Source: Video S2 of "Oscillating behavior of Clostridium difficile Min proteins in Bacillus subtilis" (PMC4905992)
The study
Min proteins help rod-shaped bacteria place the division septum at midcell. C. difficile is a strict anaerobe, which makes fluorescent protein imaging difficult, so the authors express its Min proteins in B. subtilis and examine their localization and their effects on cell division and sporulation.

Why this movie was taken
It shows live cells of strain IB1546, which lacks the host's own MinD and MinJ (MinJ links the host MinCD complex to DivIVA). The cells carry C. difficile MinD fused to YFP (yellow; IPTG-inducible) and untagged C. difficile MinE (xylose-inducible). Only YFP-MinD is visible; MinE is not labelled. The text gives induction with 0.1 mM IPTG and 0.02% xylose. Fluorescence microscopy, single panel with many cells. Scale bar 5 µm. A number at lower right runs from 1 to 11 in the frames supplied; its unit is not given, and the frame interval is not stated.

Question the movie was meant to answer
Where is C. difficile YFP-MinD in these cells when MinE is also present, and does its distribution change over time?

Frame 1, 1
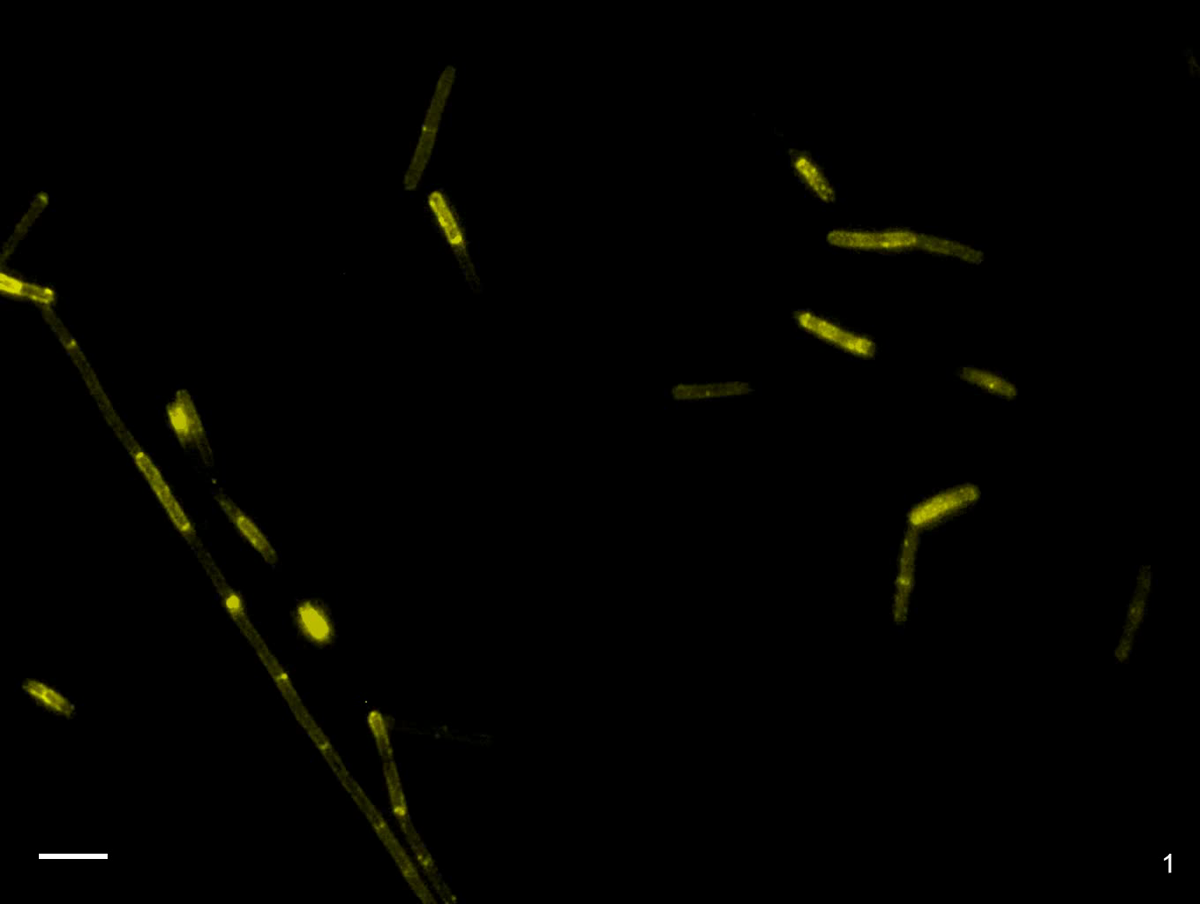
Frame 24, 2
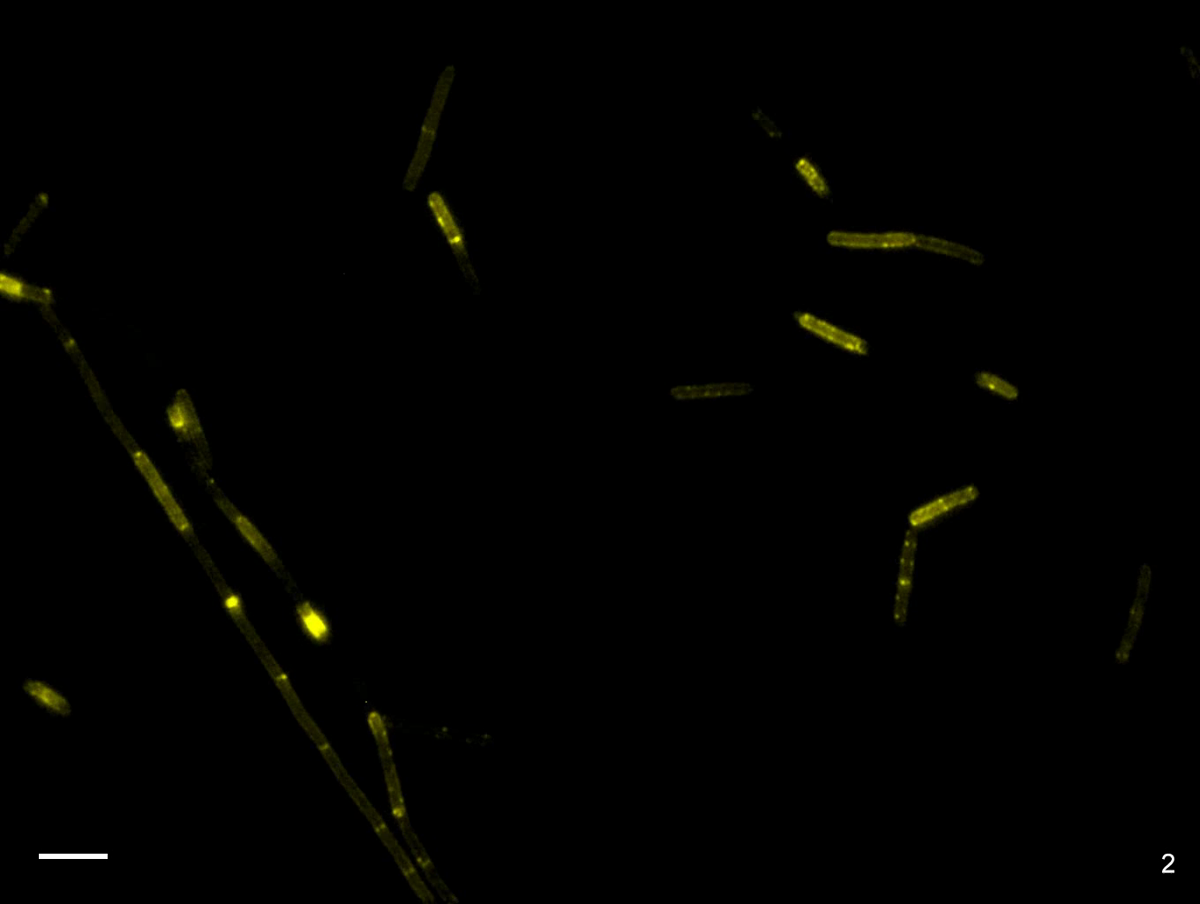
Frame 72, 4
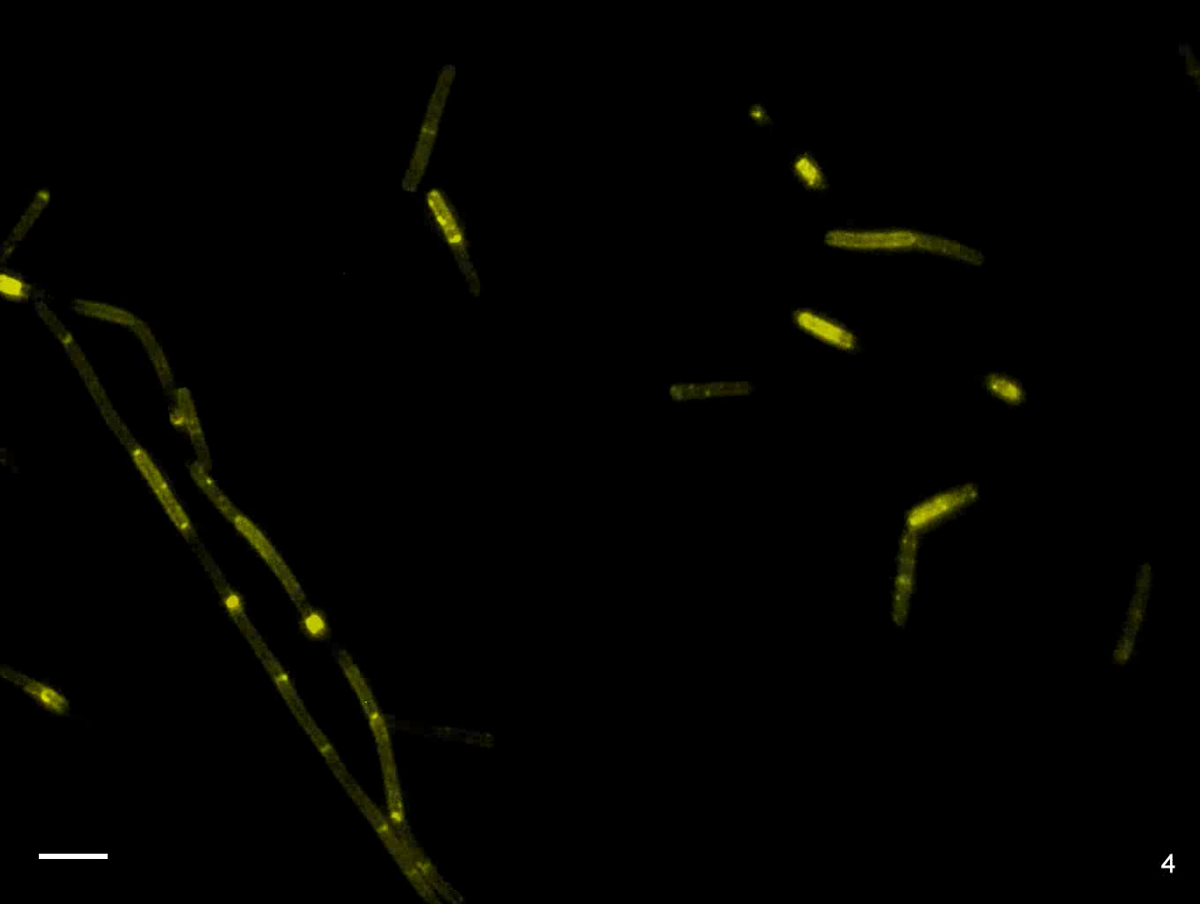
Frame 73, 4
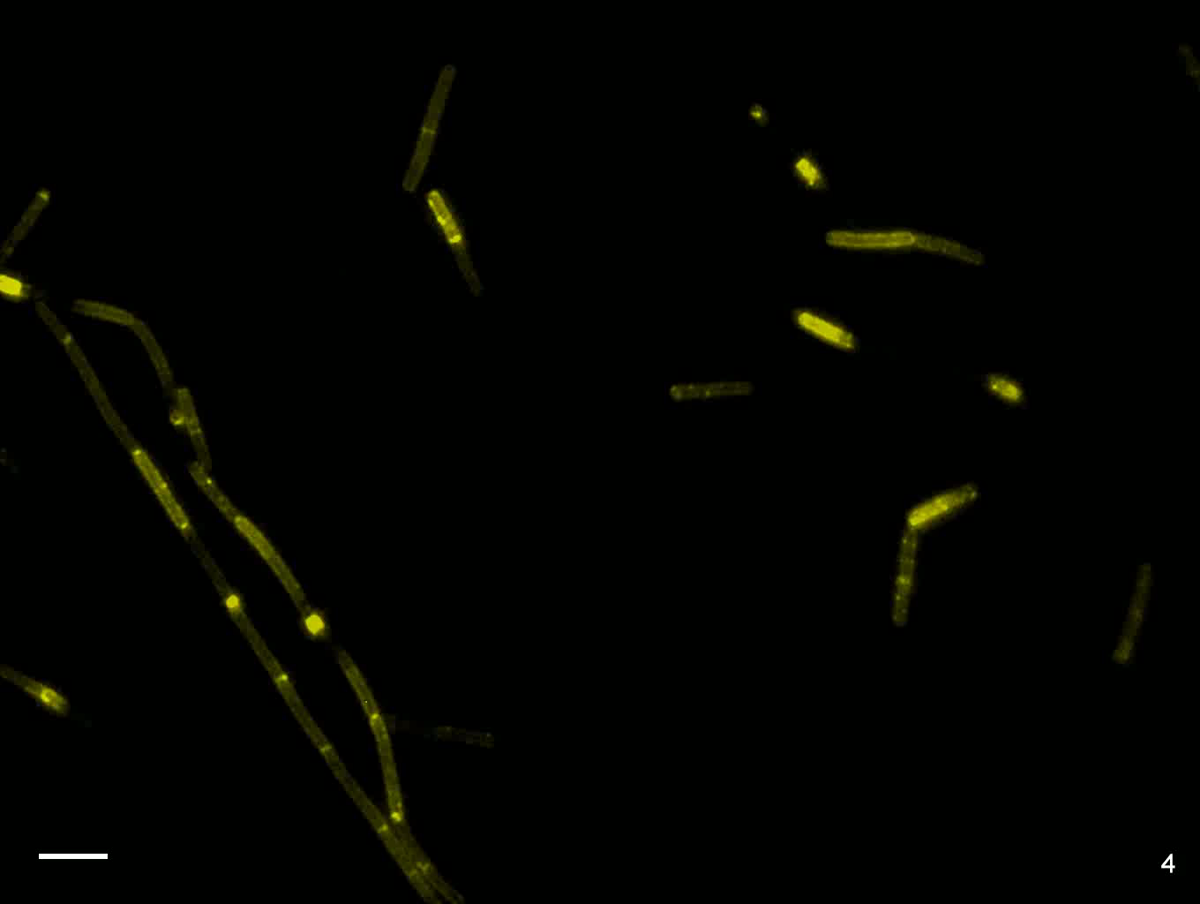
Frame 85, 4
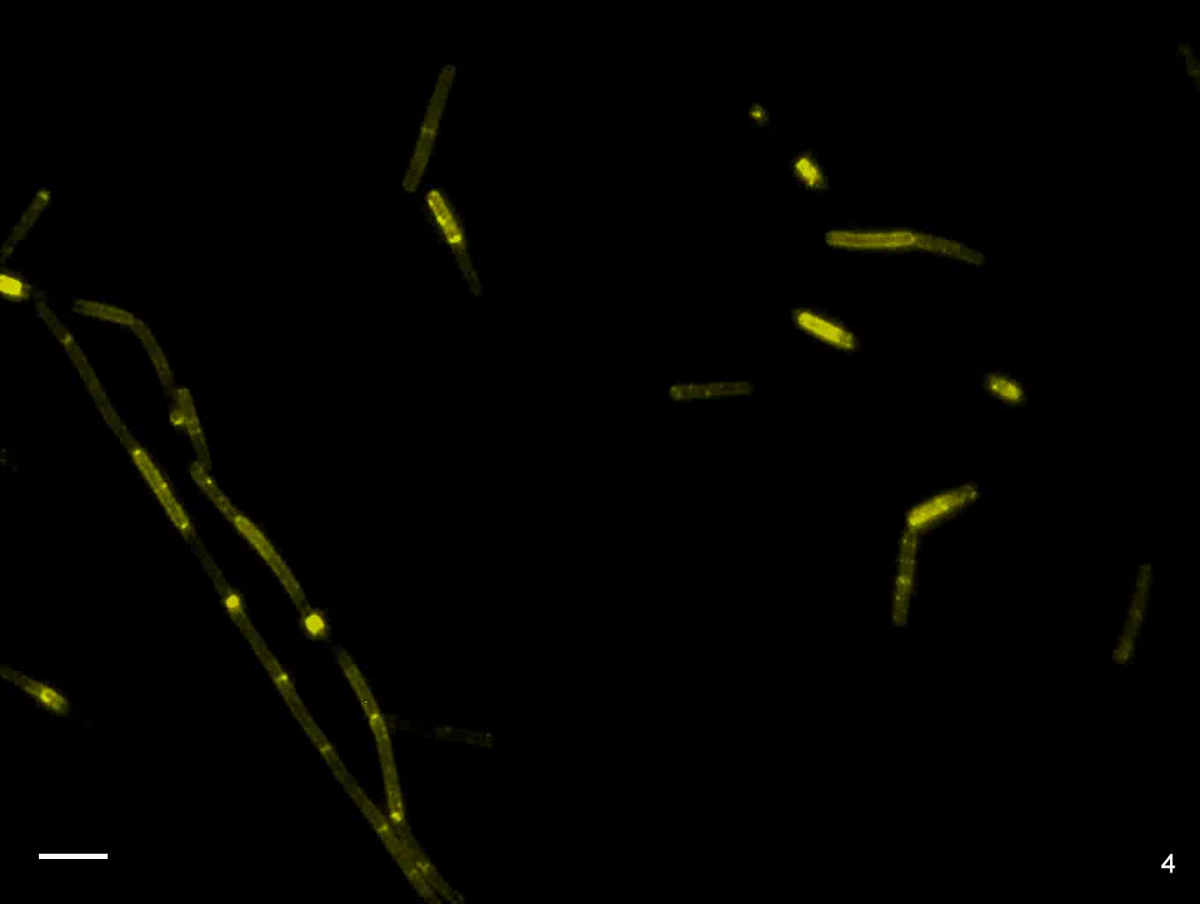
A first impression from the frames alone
Long-wavelength antiphase striping of C. difficile MinD: at least three dense zones empty while three intervening zones fill. Seen: at clock 1 dense MinD sits at the field-edge end, beside the overlapping short cell and in the compact body. By clock 8 these are small or gone, and the dense MinD is in the curved zone, the zone above the body and the zone below it. Like zones lie about 16-18 µm apart, with emptied sites roughly midway, and by clock 11 dim MinD links them. Established: E. coli filaments form oscillating MinD stripes, with a much shorter repeat (slightly over 4 µm in the source cited in the summary). Inference: C. difficile MinD and MinE alone can set up a standing wave in B. subtilis, with an unusually long repeat. Slow MinE-stimulated hydrolysis, a low MinE:MinD ratio or fast cytosolic spreading of MinD could lengthen it. A continuous cytoplasm is not proven.

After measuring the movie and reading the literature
MinD bands swap places along bacterial chain
In one long row of Bacillus cells carrying two C. difficile proteins, evenly spaced bright bands of MinD fade while other bands brighten halfway between them, repeating about every 18 micrometres, but the movie cannot show whether the row is one long cell or several cells in step.

MinD and MinE chase each other on the bacterial membrane. In short cells MinD swings from pole to pole; in a cell longer than one wavelength it forms stripes that swap with the gaps. The first reader thought C. difficile MinD does this in B. subtilis, with a long repeat.

The movie cannot decide the key point, because it has no membrane stain and records only just over half a cycle in one chain. What it does show is clear. Among eleven images, bands at 0.6, 18.7 and 37.0 µm shrink while bands at 9.7, 27.9 and about 44.6 µm grow. All five early-to-late steps pass their halfway point within about two clock units. The 28 µm band was present from the start, and the edge band shrinks without vanishing, so "three empty, three fill" is too clean: two of each are clear. The straight chain alongside stays fixed, and its segments keep their mass, which excludes drift and display effects.

MinD must move between an emptying site and a filling site 9 µm away: segments cut midway between bands change far more than static ones. That excludes septa midway between all bands. It does not exclude septa under the bands. Cells of about 9 µm in step would look the same. Regular spacing, matched timing and weak marks at dim band sites favour a filament. Three results count against it or fail to help: the 37 µm site keeps a dot for several images, the weak marks touch the lowest control value, and mass between band sites is nearly conserved if two boundaries are moved by half a micrometre. I put continuity across at least one band site at 0.5, and over three or more half-waves at 0.4.

The E. coli comparison needs correcting. The 4 µm figure comes from a modelling paper's summary. Measured E. coli filaments give 7.8 µm, nearly independent of Min levels, so 18 µm is about 2.3 times longer, and a low MinE:MinD ratio is not an obvious cause. Other zones in this field are spaced more closely, so 18 µm is not a constant. No mechanism was tested.

The paper reports pole-to-pole oscillation in up to half of these cells and cites this movie; I found no stripes or measured spacing in its text or in Figs 1-3. Stripes are long known in E. coli. This is a new case of a known kind, in one chain. A membrane stain and two full cycles would settle it.

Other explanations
1. Cells of about 9 µm, each oscillating pole to pole, septa under the bands, phases matched by recent shared division: about 0.4.
For: no-flux walls at bands give the same kymograph; near-conservation of mass with slightly shifted boundaries, and the lasting dot at 37 µm; septum-like dots about 6.5 µm apart on the straight chain.
Against: needs five similar units (7.6-9.2 µm) in step; related strains average 3.3-4 µm, though IB1546 is not listed; weak marks at dim band sites.

2. Some other mixed arrangement, for example a septum near the dot at 23.9 µm (ratio up to 2.5) or near 45 µm where another cell abuts: about 0.1.

3. Artefact of drift, focus, bleaching, saturation or splicing: under 0.01. Static neighbours stay fixed while opposite changes occur side by side.

4. A fixed intrinsic 18 µm wavelength: not supported. Other half-spacings in the field are about 3.7, 5.5 and 7-9 µm, though septa there are also unknown.

5. Travelling wave: against, as most peaks stay within about 0.5 µm; the 44 µm band does move from 41.6 to 44.7 µm.

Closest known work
Nearest: PMC12263437 (opened). E. coli filaments: MinD standing waves with fixed stripes, like neighbouring pole-to-pole oscillations, wavelength 7.8 µm with 20% variation over tenfold MinD and MinE. Same: antiphase stripes. What is left as new: C. difficile proteins, B. subtilis host, a spacing about 2.3 times longer, in one chain of unproven continuity.

PMC1484588 (opened): cites stripes with a period slightly over 4 µm in E. coli filaments; its own 10 µm model filament fills both poles and 15 µm gives a tripled pattern. The 4 µm comparator understates the measured repeat.

PMC3542138 (opened): E. coli MinDE oscillates in B. subtilis, 1.5-3.5 min per cycle; no stripes or wavelength in the passages read. Its movie was not available.

PMC11613459 (opened): E. coli MinD; pole-to-pole wavelength is twice cell length, relevant to rival 1.

PMC4905992 (source, opened): same proteins, pole-to-pole only.

PMC8155659, PMC9177070, PMC5473585 (search abstracts only): in vitro standing waves and wavelength tuned by membrane binding.

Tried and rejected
Mass balance between band sites, normalised to the static chain: inconclusive, changes with a 0.5 µm boundary shift. Septal marks at dim sites: weak, ranges touch the control, and 37 µm goes against at clocks 6-9. The 9.7-18.7 µm segment is confounded by the overlapping short cell. Correlations in a check include duplicate images and are not used as statistics. Period: dropped, under one cycle and no time unit. S1 lengths: dropped, measured width is half that in S2 (0.46-0.48 against about 0.9 µm). Fixed 18 µm wavelength: dropped. Searches for C. difficile MinDE, heterologous Min and septum-closure phase found no closer case.

